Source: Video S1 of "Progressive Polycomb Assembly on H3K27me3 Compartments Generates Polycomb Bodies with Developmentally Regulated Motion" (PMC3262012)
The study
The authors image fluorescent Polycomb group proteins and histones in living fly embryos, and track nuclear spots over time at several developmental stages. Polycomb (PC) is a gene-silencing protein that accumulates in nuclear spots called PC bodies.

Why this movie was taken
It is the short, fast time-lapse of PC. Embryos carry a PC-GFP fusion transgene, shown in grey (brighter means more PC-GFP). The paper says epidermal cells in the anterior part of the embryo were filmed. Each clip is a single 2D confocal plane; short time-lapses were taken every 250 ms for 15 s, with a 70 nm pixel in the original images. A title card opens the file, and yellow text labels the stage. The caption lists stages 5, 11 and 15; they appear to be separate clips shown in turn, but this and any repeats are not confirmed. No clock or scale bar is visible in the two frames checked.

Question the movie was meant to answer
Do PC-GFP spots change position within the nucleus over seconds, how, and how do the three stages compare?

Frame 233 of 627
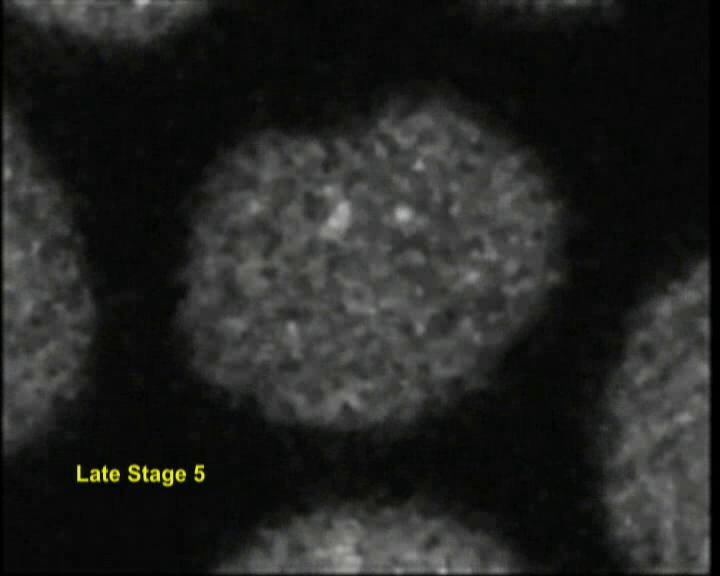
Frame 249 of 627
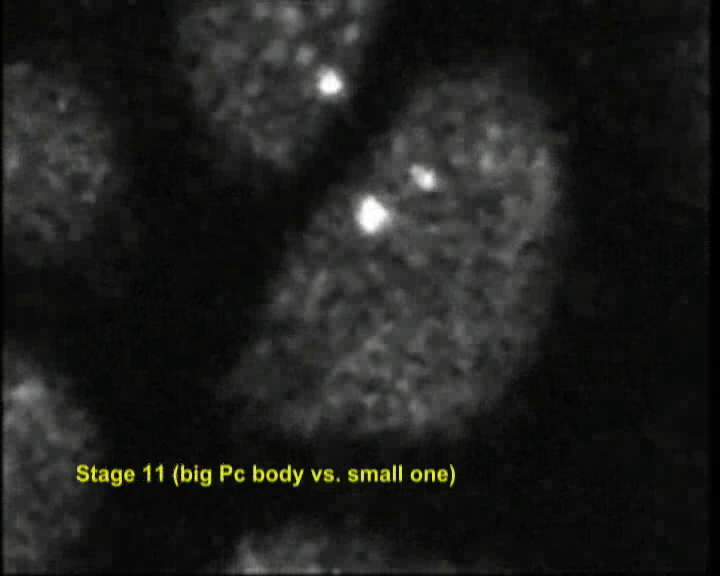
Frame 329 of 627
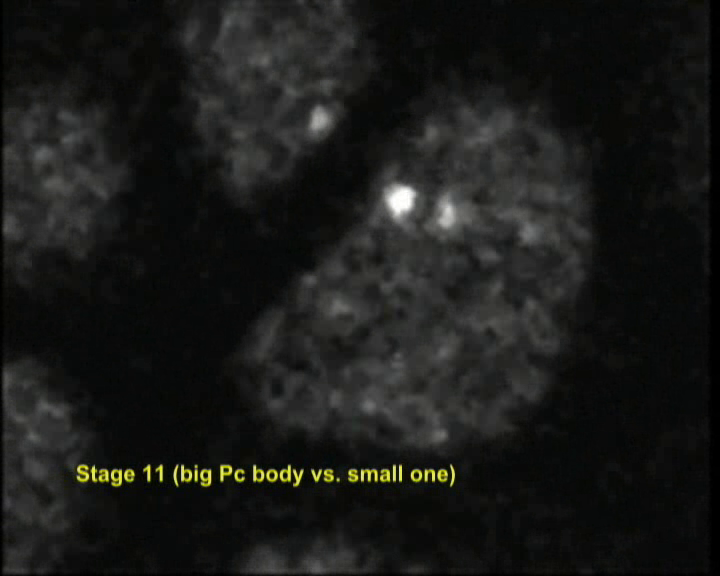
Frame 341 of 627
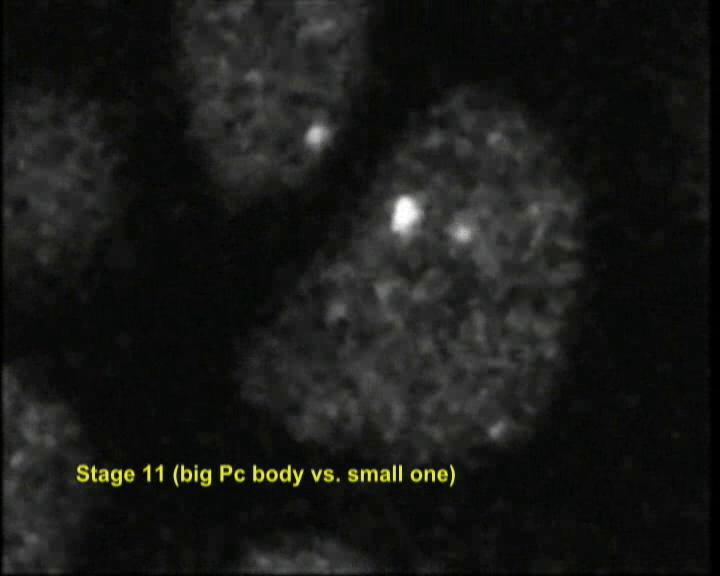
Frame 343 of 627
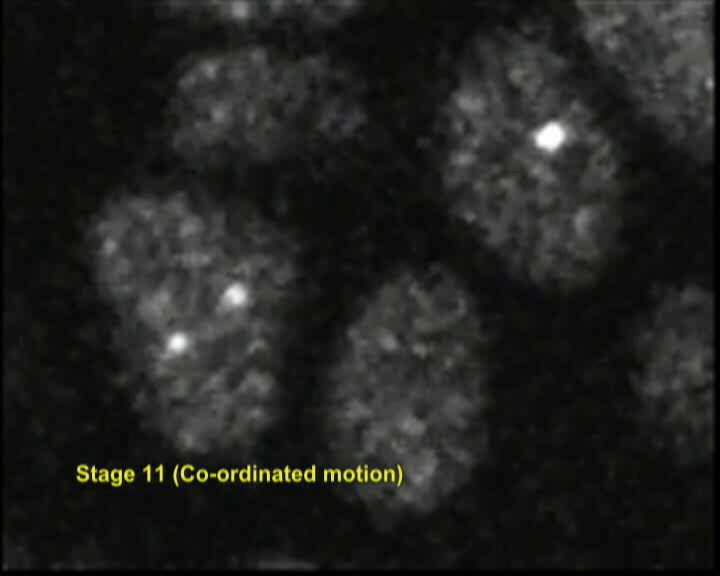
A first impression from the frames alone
A small PC body and a body in a different cell move the same way while the big body beside the small one stays almost still. Seen, by eye in sampled frames: from about 305 to 340 the small body and the neighbour's bright body travel in nearly the same direction by a similar amount. The big body, much closer to the small one, hardly follows. The end of the central nucleus nearest the small body also seems to move inward, and the neighbour's body seems to shift more than its own nuclear margin. This modifies my earlier reading that the neighbour's body mainly mirrors the big body. Inference: a mechanical strain crossing the tissue may push on both nuclei. The big body would then be the anchored one, and the small body would be carried by local nuclear deformation rather than swinging freely on a looser tether. Coincidence between two independent movements is also possible.

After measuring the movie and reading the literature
Spots in neighbouring nuclei briefly drift alike
In one event lasting about 6.5 seconds, a small Polycomb spot and a bright spot in the next nucleus both drift about half a micrometre in similar directions, but their movements match no better than two independent slow wanderings would.

In one stage 11 clip, a nucleus holds a bright and a weak Polycomb body, and the next nucleus holds another bright body. The first reader saw the weak body and the neighbour's body travel together while the nearby bright one stayed. The idea that tissue strain caused this cannot be tested here: there is one event, one plane and no envelope or membrane marker.

The movement itself is real. From frame 299 to 337 the weak body went (+4,+43) px, the neighbour's body (-24,+46) and the big body (+13,+1), about 0.53, 0.64 and 0.16 µm by the bar of Fig. S3B. Directions differ by about 33 degrees.

Part of it belongs to the nuclei. The neighbour's tip moved 24 px the same way; the central top margin moved 13 px, or 23 px at one point. The big body moved with its left margin and kept its depth within 2 px, as did the neighbour's body. Only the weak body went inward, by 24 px. Riding with the margin therefore describes the big body better than standing still; tethering is not shown.

Is there a link between the two travellers? Against independent walks with the same spectrum, their vertical agreement is unremarkable, raw (p 0.15 to 0.25) or with margins subtracted (p 0.16 to 0.63). Once straight trends are removed it is -0.35 or 0.02. Their travel is staggered: 57% against 19% complete at frame 315. Some measurements lean the other way. A simpler circular-shift test gave low p at long lags and for raw short steps, and affine fits of the central nucleus account for most of the weak body's path to frame 327, though they misplace the big body and fail by 339. The two outlines themselves agree only suggestively (p 0.06 to 0.11).

The neighbour's body fades relative to its nucleoplasm while its section grows, so focus or tilt may contribute.

In PH-GFP, nuclei share net direction in 2 of 3 clips, one of them with plain field drift and one with tiny motion; the stage 11 clip shows none, and the second stage 11 PC-GFP clip is mixed.

The paper prints this clip as Fig. S3B, pointing to the weak body, and reports that weak bodies move more and that long-range motion is often related to nuclear deformation. Figures 6, 7, S6 and S10 pool tracks and show no cross-nucleus comparison.

Verdict: the observation holds for 1 event; the strain reading is not supported and not excluded. Many neighbouring pairs, imaged in volumes with an envelope marker, would decide.

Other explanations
1. Strain crossing the tissue moves both nuclei and carries the small body by local deformation (reader's view), about 12%. For: margins tend to move together (p 0.06-0.11); affine fits to 327; two nuclei outlines do change. Against: no correlation beyond independent walks; small body gains 24 px depth; staggered steps; the local margin gives 13 to 23 px of 43-48. Not excluded with one event.
2. Focal shift or tilt of the tissue in a single plane, about 18%. For: neighbour's body/nucleoplasm falls from about 3.5 to 2.0-2.5 while that nucleus's visible section grows from about 22,600 to 27,700 px; big body rises from about 3.5 to over 4. Against: does not readily give a 24 px inward gain for the small body with the big body's depth fixed. No z data, so it cannot be tested; may add to the main explanation.
3. Whole-field drift alone, under 5%. Field (+4,+10) is too small and the bodies differ. The same measure does find drift in S8 stage 5: field (13,-20), with 3 of 4 bodies at (6 to 9, -16 to -19); the fourth, (5,-44), moved further.
Chance alone: two random directions agree within 33 degrees about 18% of the time, and this pair and window were picked after viewing.

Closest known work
Nearest, PMC3262012 (source, opened in passages and figures): same clip; reports that the weak body moves relative to the strong one, coordinated long-range motion, and its relation to nuclear deformation. Left as new: only the cross-nucleus comparison in 1 event, which does not exceed independent walks.
PMC535927 (opened in passages): nuclear movement and deformation overlay particle motion and need registration; cultured cells.
PMC11450824 (opened in passages): fly germband nuclei deform and disperse in z during tissue extension; no chromatin spots, minutes rather than seconds.
PMC5987180 (search abstract only): correlated motion of neighbouring microdomains in one nucleus.
PMC2525605 (opened, search words not found).

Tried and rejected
Image registration of nuclei gave model-dependent residuals because the neighbour is cut by the frame and PC-GFP texture is noisy; all models are reported as rough guides. First outlines merged with the caption after frame 333, redone with it masked. Automatic spot finding picked caption letters, replaced by hand-seeded tracks. Lagged correlation has a broad maximum (dy r 0.59, neighbour leading by 10-12 frames), too few events to claim a delay. Circular-shift p values at long lags were dropped in favour of independent-walk surrogates because each track holds about one slow trend. My earlier use of margin correlation as proof of shared nuclear movement is withdrawn. One script failed and was rerun (39).

